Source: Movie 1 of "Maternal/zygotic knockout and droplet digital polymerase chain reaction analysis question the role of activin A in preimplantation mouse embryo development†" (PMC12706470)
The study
The authors delete Inhba, the gene encoding activin A, in growing mouse oocytes using Zp3-Cre/LoxP. They combine this with an Inhba knockout allele to remove the maternal supply alone or both the maternal and the embryo's own supply, and follow preimplantation development in culture.

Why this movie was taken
It compares individual embryos of three genotypes, collected as zygotes 24 h after hCG injection and cultured outside the reproductive tract in M16 medium. Left: control (Inhba LoxP/LoxP). Middle: m-KO, maternal knockout with a functional paternal allele. Right: mz-KO, maternal and zygotic knockout. Each panel shows one embryo in a round well. Images are greyscale transmitted light from a PrimoVision incubator system, with no fluorescent marker. The printed clock runs from 0 to 98 h 40 min. The methods give one image every 10 min; the frame count and clock suggest about 20 min between distinct images here. Scale bar 50 µm.

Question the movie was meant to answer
How does each embryo develop over about four days, and do the three genotypes differ in timing or appearance?

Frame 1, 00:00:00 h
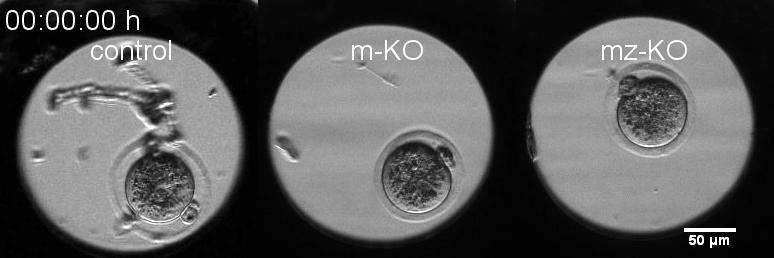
All three embryos are zygotes, fertilised eggs that have not yet divided. Each is a single granular cell about 65-70 µm across inside its zona pellucida. At least one polar body sits in the space beneath the zona, clearest in the control, so the egg has extruded chromosomes in meiosis. At 24 h after hCG, mouse zygotes normally carry maternal and paternal pronuclei and are replicating DNA. I cannot resolve pronuclei with confidence here. The material stuck to the control's zona is probably cumulus remnant or debris.

A mouse zygote starts on proteins and mRNAs the oocyte stored. Its own genome switches on mainly at the two-cell stage, and the embryo then cleaves, compacts at about eight cells, and forms a blastocyst with trophectoderm around a fluid-filled cavity and an inner cell mass.

Activin A, a dimer of Inhba-encoded subunits, is secreted and signals through activin receptors to SMAD2/3. The m-KO embryo lacks the oocyte's supply but could make activin from its paternal allele after genome activation; the mz-KO can do neither. Culture also removes any activin from the oviduct. So far, the three look alike in stage and size, as expected if any effect of losing activin appears later.

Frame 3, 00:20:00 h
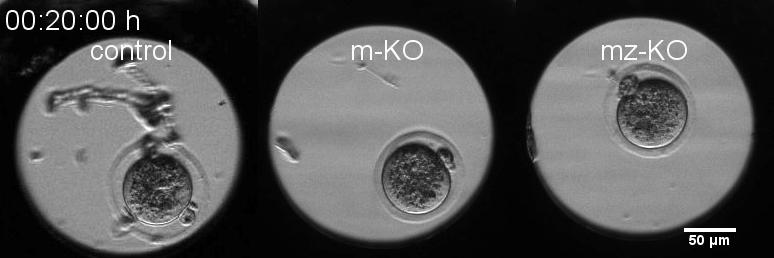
All three embryos are still undivided zygotes. None has a cleavage furrow, has elongated or has changed in size, and the polar bodies stay in place beneath the zona. This is expected, because the first cell cycle in mouse lasts most of a day and 20 minutes is only a small part of it. DNA replication and the approach of the pronuclei would probably go on inside a rounded, outwardly quiet cell like this. The granular cytoplasm hides the pronuclei, so I cannot place any embryo within the cycle.

The fine granule pattern differs slightly between images in every genotype. Organelles and vesicles moving on the actin and microtubule networks could do this, but so could small focus changes, so I do not count it as an event. Losing the oocyte's Inhba has no visible effect on either knockout over this interval, which is too short to test timing.

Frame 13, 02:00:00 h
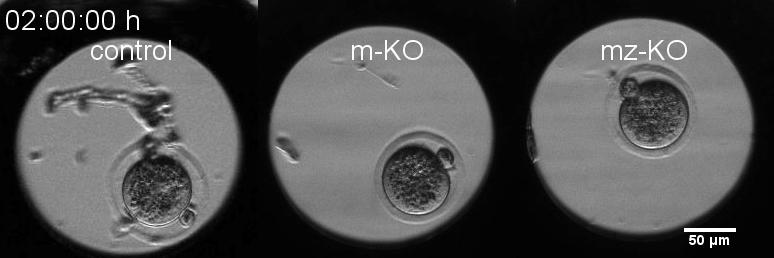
All three embryos are still in the first cell cycle at two hours. Each remains a single round cell of unchanged size inside its zona, with a smooth outline, no furrow and its polar body still next to the egg surface. An intact membrane and steady volume suggest that each zygote is tolerating the move into M16, whatever its Inhba genotype.

The cytoplasmic granules keep rearranging in all three while the cell edges stay about equally sharp. This makes slow organelle movement somewhat more likely than I allowed earlier, though a small focus change is still possible. In the m-KO, the granules fill the cell interior and leave a paler rim along part of the cortex, an arrangement that persists throughout.

The pronuclei are probably finishing DNA replication or in G2, but I cannot see them. With no division yet in any embryo, there is still no evidence for or against a timing effect of maternal activin A.

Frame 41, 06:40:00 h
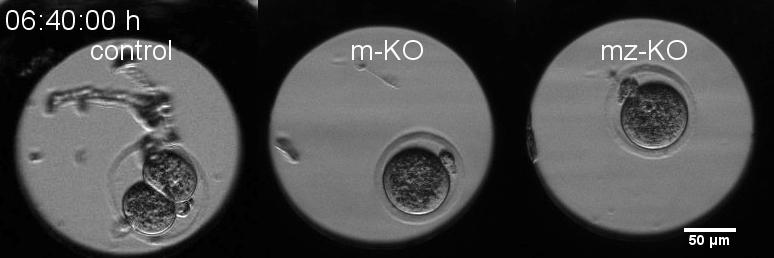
The control embryo has completed its first mitosis, while both knockouts remain zygotes. Its single cell was still round at 2 h 50 min, elongated with a shallow furrow at 3 h 00 min, and was two similar-sized blastomeres by 3 h 10 min, so the visible split was fast after a long quiet phase. An actomyosin ring normally cuts the cell between the separated chromosome sets. The daughters, each about 50 µm across, share the original volume without growth, as expected of cleavage. They then stay in contact along a flat interface, with the polar body pressed into the junction.

Mouse zygotic mitosis lasts roughly 1.5-2 h, so the control was probably already in or entering mitosis at 2 h, later than I suggested. Its blastomeres should now be approaching major genome activation, which is not visible here.

Neither knockout shows a furrow, giving a lag of at least three and a half hours. Both lack maternal activin A, so a slower first cycle is possible, but different fertilisation times could also explain it. Each knockout's polar body stays against the egg surface; the m-KO's keeps the two-lobed outline it had at the start.

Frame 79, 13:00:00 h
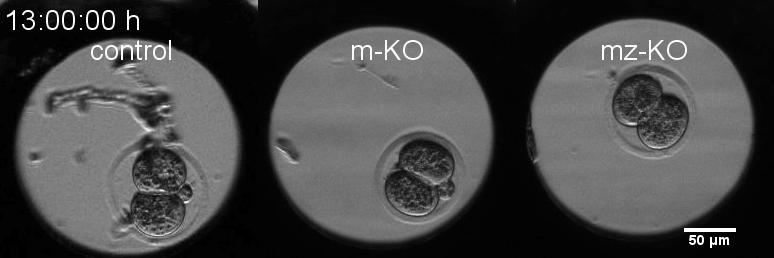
Both knockouts have now completed their first mitosis, so losing maternal activin A has not blocked division. The m-KO zygote begins to furrow at 8 h 00 min and is two blastomeres by about 8 h 30 min; the mz-KO shows two overlapping blastomeres from about 10 h 10 min. They divide about 5 h and 7 h after the control. In each, similar-sized daughters stay in contact inside the zona, consistent with normal spindle placement and cytokinesis.

The m-KO and mz-KO embryos share the same maternal loss, and little paternal Inhba expression is likely before major genome activation. The gap between them may therefore be embryo-to-embryo variation or different fertilisation times, which also weakens the case that the control's lead is genetic.

The m-KO polar body rounds up and settles into the cleft between blastomeres, while the mz-KO polar body disappears from the side of the embryo as the blastomeres take up its place, probably overlapped by one of them. The control remains two-celled, its pair turning slightly within the zona, as expected in the long second cycle, when the embryonic genome normally takes over.

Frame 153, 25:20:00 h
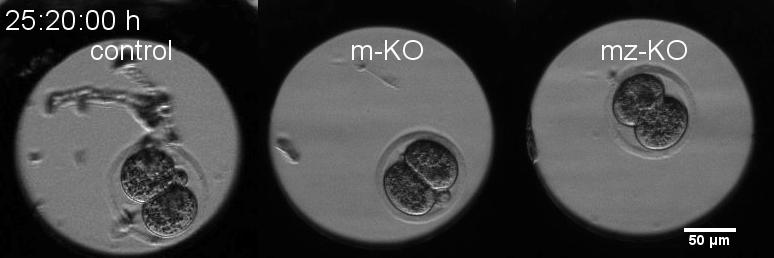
All three embryos remain two-celled throughout these 12 hours, the long second cycle of mouse development. By now the control has spent about 22 h at this stage, the m-KO about 17 h and the mz-KO about 15 h. In mouse the second cycle often takes around 20 h or more, mostly in an extended G2, and major genome activation occurs during it. The control is therefore probably close to its second mitosis, but no blastomere has rounded up or furrowed, so this interval adds no new evidence about timing.

The control pair turns slowly and steadily inside the zona, its polar body staying in the cleft. A smoother patch in each control blastomere may be the nucleus, but I cannot confirm it. The m-KO pair also turns slightly and keeps a broad, flat contact, while the mz-KO barely moves.

Both knockouts keep intact, similar-sized blastomeres without fragmentation. If the m-KO has begun transcribing paternal Inhba, that has no visible consequence yet.

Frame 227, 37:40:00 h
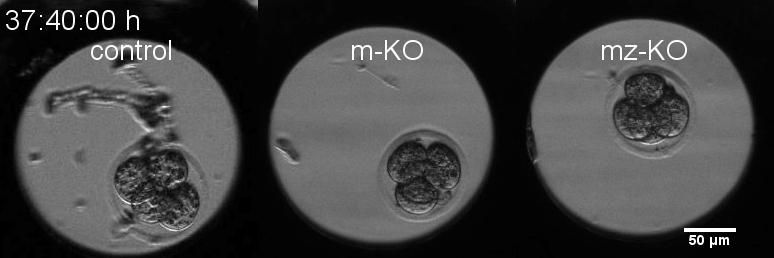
All three embryos complete second-cycle divisions, so the knockouts get past the two-cell stage. In mouse this normally requires embryonic transcription, so genome activation was probably adequate in each, and none shows the two-cell arrest that some strains suffer in M16.

The control divides between 27 h 20 min and 29 h 30 min, the m-KO by 31 h 30 min and the mz-KO by 33 h 30 min. The control has four blastomeres. Each knockout clearly shows three, with a fourth probably hidden beneath in a tetrahedral packing. The mz-KO cells shift into a tighter cluster by 35 h 40 min, while the others hold their arrangement.

The order matches the first division, but the second cycle lasted about 24-27 h in the control and 21-24 h in both knockouts. The knockouts' lag has therefore not grown and has probably narrowed, so this cycle gives no sign that losing activin A slows division.

Blastomere outlines remain distinct, so compaction has not begun.

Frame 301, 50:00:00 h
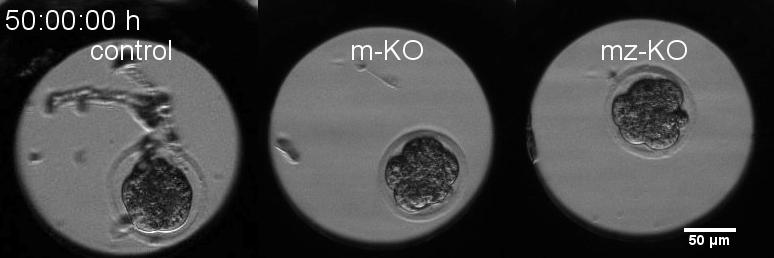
The m-KO embryo has caught up with the control at the third cleavage, but only the control has compacted. The first four-cell-stage blastomere divides at about 42 h 30 min in the m-KO and 42 h 40 min in the control, and both have finished the round by about 45 h 20 min. The mz-KO follows at about 46 h to 47 h 40 min. Overlap prevents exact counts, but all are probably at or near eight cells. From the second division to the third took about 12 h in the m-KO, 13 h in the mz-KO and nearly 15 h in the control, so this cycle again gives no sign that losing activin A slows division.

From about 47 h, the control's blastomeres flatten together, and by 50 h most clefts have gone, leaving a nearly smooth outline. In mouse, E-cadherin adhesion and actomyosin tension at the outer cell surfaces drive this change, along with polarisation that prepares cells for trophectoderm or inner cell mass fates.

Both knockouts still show bulging blastomeres, though their internal boundaries look less distinct, perhaps early compaction. Later division can explain the mz-KO's delay but not the m-KO's, which divided with the control. One slower embryo does not show that maternal activin A is needed for compaction.

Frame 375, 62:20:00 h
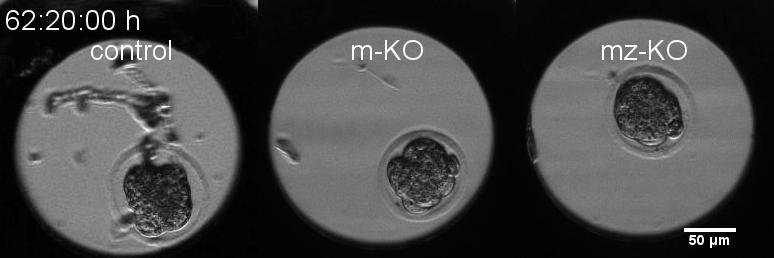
The embryos enter the fourth cleavage, the m-KO first, and dividing cells repeatedly bulge out of the mass. The m-KO has only partly smoothed its outline by 52 h 50 min when a rounded cell about 35 µm across pushes out at 53 h 10 min, a size that suits an eight-cell-stage blastomere in mitosis. It sinks back within an hour, and further lobes and smaller rounded cells then come and go around the edge to 62 h.

The control stays compacted until about 55 h 50 min. Single lobes then bulge at different sites from 56 h, and at 60 h a rounded cell about 30 µm wide projects, flattening back against the mass by 61 h. In mouse, blastomeres round up for mitosis and temporarily loosen their contacts, which fits this in-and-out movement.

The mz-KO compacts between 52 and 56 h, its main mass becoming smooth beside a small knob that is probably the polar body. At about 60 h it too pushes out a rounded cell, about 26 µm across, which later flattens. In this embryo, then, compaction does not need activin A from oocyte or embryo.

The m-KO therefore compacts least cleanly, perhaps partly because its divisions began before flattening was complete. No embryo shows a blastocoel yet.

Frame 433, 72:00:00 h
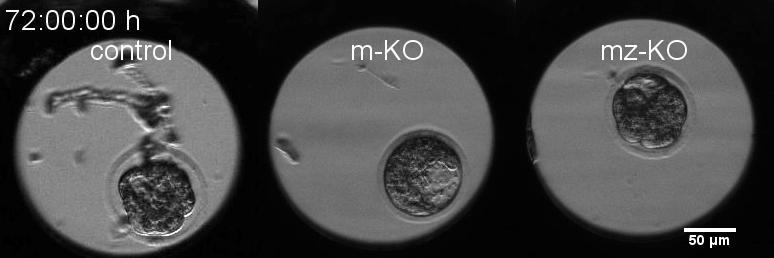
The two knockouts begin to cavitate before the control, the m-KO probably first. Its blastomeres bulge separately until about 65 h, probably completing the fourth cleavage it had entered before the control, then flatten together by 67-69 h. A paler patch appears on one side at about 69 h and has a sharp edge by 71 h. By 72 h it is a distinct cavity roughly 30 µm across, while the embryo has rounded up and nearly fills its zona. In mouse, outer cells seal with tight junctions and Na⁺/K⁺-ATPase draws water inward, so this embryo probably has a working trophectoderm epithelium. Its edge cells merged into the outline, so most were probably blastomeres.

The mz-KO embryo bulges from 64 h, probably dividing, and opens a pale crescent beneath its surface at about 70 h 20 min. This persists and widens to 72 h while the outline is still lobed, so it is probably an early cavity. The control remains lobed without a clear cavity. Maternal activin A is therefore not required to start cavitation, and the mz-KO suggests that the embryo's own supply is not needed either. Whether loss hastens cavitation cannot be judged from single embryos.

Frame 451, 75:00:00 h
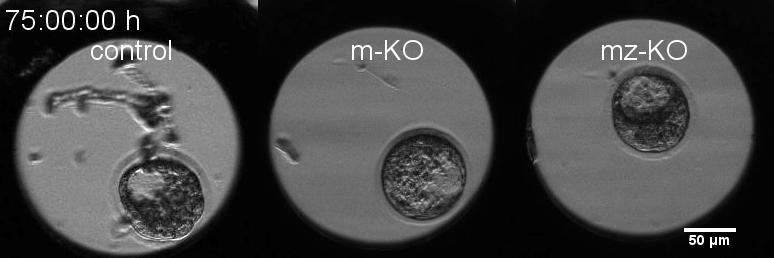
All three embryos now cavitate, so each has probably built a sealed, fluid-pumping trophectoderm, including the mz-KO, which has no Inhba of its own. The control opens a small pale cavity on one side by 72 h 30 min. It grows steadily to about 30-35 µm while the lobes flatten, the outline rounds and the embryo enlarges. In mouse, tightening junctions hold in the fluid, and its pressure stretches the outer cells.

The mz-KO embryo's cavity expands to fill nearly half the embryo by 75 h, leaving a darker cell mass opposite that probably includes the future inner cell mass. The m-KO embryo swells by several per cent and fills its zona, but its cavity edge blurs as paler texture spreads, perhaps because cells overlie the cavity.

Though it divided first, the control cavitates last, about 2 h after the mz-KO. The knockouts therefore reach cavitation sooner after their first division, but single embryos cannot establish a genotype effect.

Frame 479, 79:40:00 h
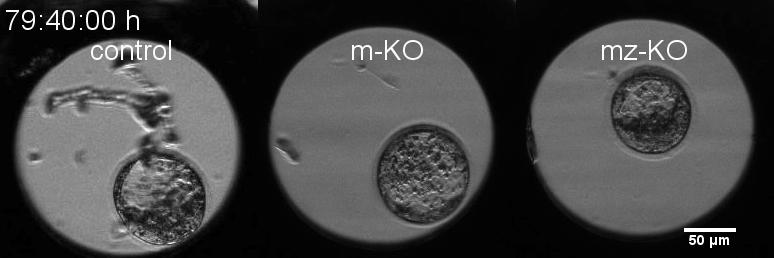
The control and m-KO embryos are now expanding as blastocysts, probably because their trophectoderm pumps fluid in faster than it leaks out. Each widens from roughly 82 to 88 µm and presses closer to its zona. In the control, the first cavity enlarges and a second pale area appears beside it from about 77 h. By 79 h 40 min the two look nearly continuous, probably because fluid pockets are merging, and the denser cells are increasingly confined to the opposite side. In mouse, small fluid pockets commonly coalesce into one blastocoel.

The m-KO embryo takes on an even, mosaic-like texture, which fits stretched trophectoderm seen face-on over the cavity; its inner cell mass cannot be placed.

The mz-KO embryo keeps a cavity over about half its interior, but its boundary shifts and its diameter stays near 76 µm. Its fluid gain may be slower or offset by leakage. Because the m-KO also lacks maternal activin A yet expands, maternal loss alone does not explain this difference; zygotic loss or individual variation could.

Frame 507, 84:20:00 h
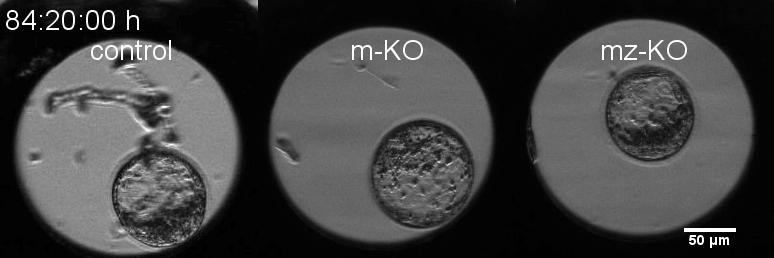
The control blastocyst partly collapses and then refills, while both knockouts keep expanding. Between 79 h 40 min and 80 h 30 min, the control shrinks away from part of its zona and its trophectoderm outline buckles. It still bulges unevenly at 81 h 10 min, then rounds up and presses against the zona again by about 82 h 50 min, with one broad cavity above a dense cell mass. Fast loss and slower recovery fit a brief leak followed by renewed pumping. In mouse, rising pressure or trophectoderm mitosis can open tight junctions, which then reseal; I cannot see which happened here.

The m-KO embryo widens steadily from about 90 to 99 µm without such a collapse, and its darker cells gather on one side, perhaps around the inner cell mass.

The mz-KO embryo grows from about 77 to 86 µm, its dense cells forming a crescent below the cavity. Its earlier stall was therefore temporary, so sustained expansion at this stage does not require activin A from oocyte or embryo.

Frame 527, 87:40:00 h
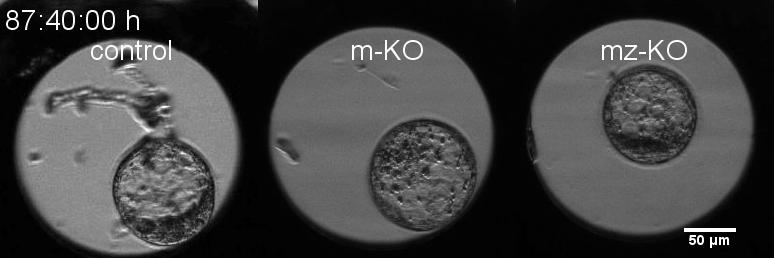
All three blastocysts keep expanding without another visible collapse, so each trophectoderm is probably sealed well enough for fluid entry to exceed leakage. The control widens most, from about 91 to 98 µm, and has recovered fully from its brief deflation. Its cavity boundary blurs at about 85 h 30 min, then sharpens as the dense cells settle into a crescent against one wall. This group probably includes the inner cell mass, pushed aside as the blastocoel enlarges.

The m-KO embryo widens by about 5%, to roughly 105 µm, and stays the largest. Its dark granular cells remain gathered on one side, with a sharp boundary against the clear cavity at about 85-86 h, while scattered spots elsewhere are probably stretched trophectoderm seen face-on. The dense group is therefore probably the inner cell mass with its overlying trophectoderm. The mz-KO embryo grows from about 85 to 91 µm, with rounded outlines, probably trophectoderm cells, over its cavity and the dense crescent still opposite.

Mouse blastocysts stretch and thin the zona before hatching; none has broken through here. The mz-KO remains smallest, but its growth over this interval resembles the control's.

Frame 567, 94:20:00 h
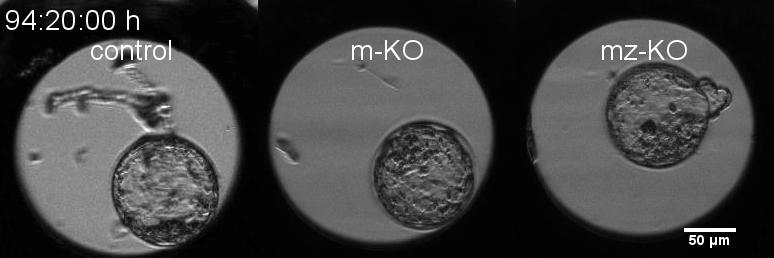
The mz-KO blastocyst is the first to begin hatching, so this step does not require activin A from oocyte or embryo. It contracts by about 7% at around 90 h, refills to about 100 µm, and shows a small bump on its zona by 93 h. By 94 h 10 min a thin-walled, balloon-like protrusion, probably trophectoderm, stands out there, and it is lobed at 94 h 20 min while the rest stays inside. In mouse, trophectoderm proteases and cavity pressure help open the zona; the main body stays expanded, so pressure is probably still pushing cells out.

The control collapses twice in quick succession. It loses over 10% of its diameter between about 88 h 30 min and 89 h, partly refills, and shrinks again at 90 h 10 min to about 85 µm, its buckled trophectoderm drawn off the zona. It is already refilling by 91 h and reaches about 103 µm with its dense crescent retained, repeating its earlier leak-and-refill pattern. The m-KO reaches about 110 µm, then drops abruptly at 93 h 30 min and again at 94 h 20 min, to about 98 µm, probably losing fluid. Neither has visibly hatched.

The mz-KO's smaller size therefore did not predict later hatching, though one embryo cannot show that activin loss hastens it.

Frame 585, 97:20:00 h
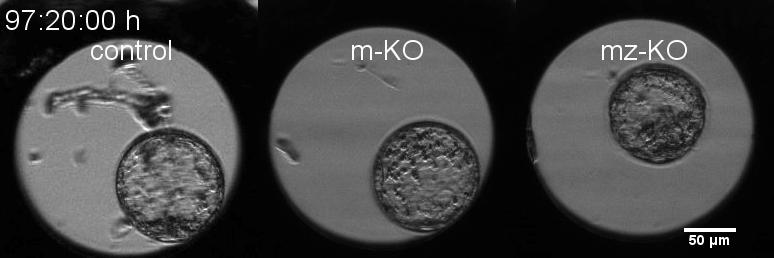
The mz-KO blastocyst reverses its hatching: the trophectoderm it had pushed through the zona is drawn back in. The protrusion enlarges at 94 h 50 min, is lobed again by 95 h 20 min, then shrinks to a pointed corner by 95 h 50 min. A small knob reappears at 96 h 20 min, and by 97 h 20 min the outline is round and the embryo narrower, about 95 µm. No cells are left in the well, so retraction is likelier than detachment. The blastocoel probably leaked and lost the pressure holding the cells out, perhaps helped by actomyosin contraction. A breach may persist out of view, so my earlier note shows only the start of hatching, not that it can be completed without activin.

The control dips about 5% by 95 h 50 min and refills to about 103 µm, keeping its dense cell mass. The m-KO regains some width. Neither hatches, so no genotype has completed hatching.

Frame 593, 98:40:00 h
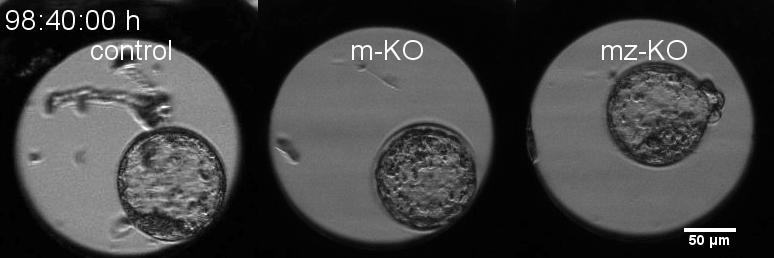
The mz-KO blastocyst starts hatching again, so its trophectoderm can probably rebuild the pressure it lost. The embryo is still round at 97 h 30 min, shows a small point by 97 h 50 min, and by 98 h 40 min has pushed out a lobed cell cluster about 20 µm across. The main body widens again by about 5%, which fits pressure-driven extrusion. The speed suggests that cells are using an existing zona breach, as I suspected after the retraction.

The m-KO blastocyst abruptly leaks: between 98 h 00 min and 98 h 10 min its diameter falls about 12%, or roughly a third of its volume. Its trophectoderm separates from a zona that stays stretched, then partly refills by 98 h 40 min, implying resealing and renewed pumping.

The control also shrinks slightly, losing about 4% of its diameter at 98 h, then refills to about its previous size, keeping its dense cell crescent. All three end as blastocysts, so neither maternal nor combined activin loss blocked this development here. No embryo completes hatching, and single embryos cannot establish timing differences between genotypes.

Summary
Each zygote divides its stored cytoplasm into smaller cells, which seal an outer trophectoderm epithelium and pump in fluid to form a blastocyst. The control first divided at about 3 h, the m-KO at about 8 h and the mz-KO at about 10 h. After a long two-cell stage, when the embryonic genome normally takes over, they divided again at about 28, 30 and 33 h. Third cleavages began together in the m-KO and control (about 42 h 30 min) and at about 46 h in the mz-KO. The control compacted by 50 h and the mz-KO by 52-56 h, while the m-KO smoothed only partly before fourth-cleavage bulging began at about 53 h, against 56 h in the control and 60 h in the mz-KO. Cavities appeared at about 69-71 h in the m-KO, 70 h 20 min in the mz-KO and 72 h 30 min in the control. Each blastocyst then expanded, interrupted by abrupt shrinkage that probably reflects leakage, followed by refilling. The mz-KO began hatching at about 93-94 h, withdrew by 97 h 20 min and restarted by 98 h 40 min. None finished hatching.

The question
Partly. All three embryos progressed from zygote (0 h) to expanded blastocyst (84 h 20 min, 98 h 40 min), so neither maternal nor combined Inhba loss blocked development here. Timing differed: both knockouts divided later at first (13 h shows all at two cells), but the m-KO had caught up by the third cleavage and both cavitated slightly before the control. At 62 h 20 min their outlines differed, without a consistent knockout pattern. Later, the mz-KO stayed smallest at 84 h 20 min yet alone protruded at 98 h 40 min. With one embryo per genotype and unknown fertilisation times, none of these differences can be assigned to genotype. In a larger study of zygotic loss alone, cleavage, compaction and cavitation timing matched controls (PMC11736436); it did not test maternal loss.

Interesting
1. Both knockouts took about 60-61 h from first division to cavity, against about 69 h in the control. They gained time step by step: the second cycle lasted about 22-23 h against 25 h, and the third about 12-13 h against nearly 15 h. The control may simply have been slow, or activin may restrain the pace. The intervals are fairly reliable, but a genotype effect is very uncertain. Time many embryos from pronuclear breakdown, with added activin A as rescue.

2. The mz-KO withdrew its protruding trophectoderm as its main body shrank, then extruded cells again. Hatching may depend on cavity pressure, with actomyosin pulling cells back. I am fairly confident of the reversal, but not of its cause. Image membrane and myosin reporters, and test ouabain or myosin inhibition.

3. Sudden collapses occurred in every genotype. The m-KO shrank by about 12% in diameter between 98 h 00 min and 98 h 10 min, leaving its zona stretched, and the control collapsed at about 80, 89 and 90 h; each then at least partly refilled. This suggests a sudden junctional leak, perhaps during a trophectoderm division. The collapses are clear; the trigger is a guess. Combine labelled ZO-1, a chromatin reporter and a fluid-phase dye.

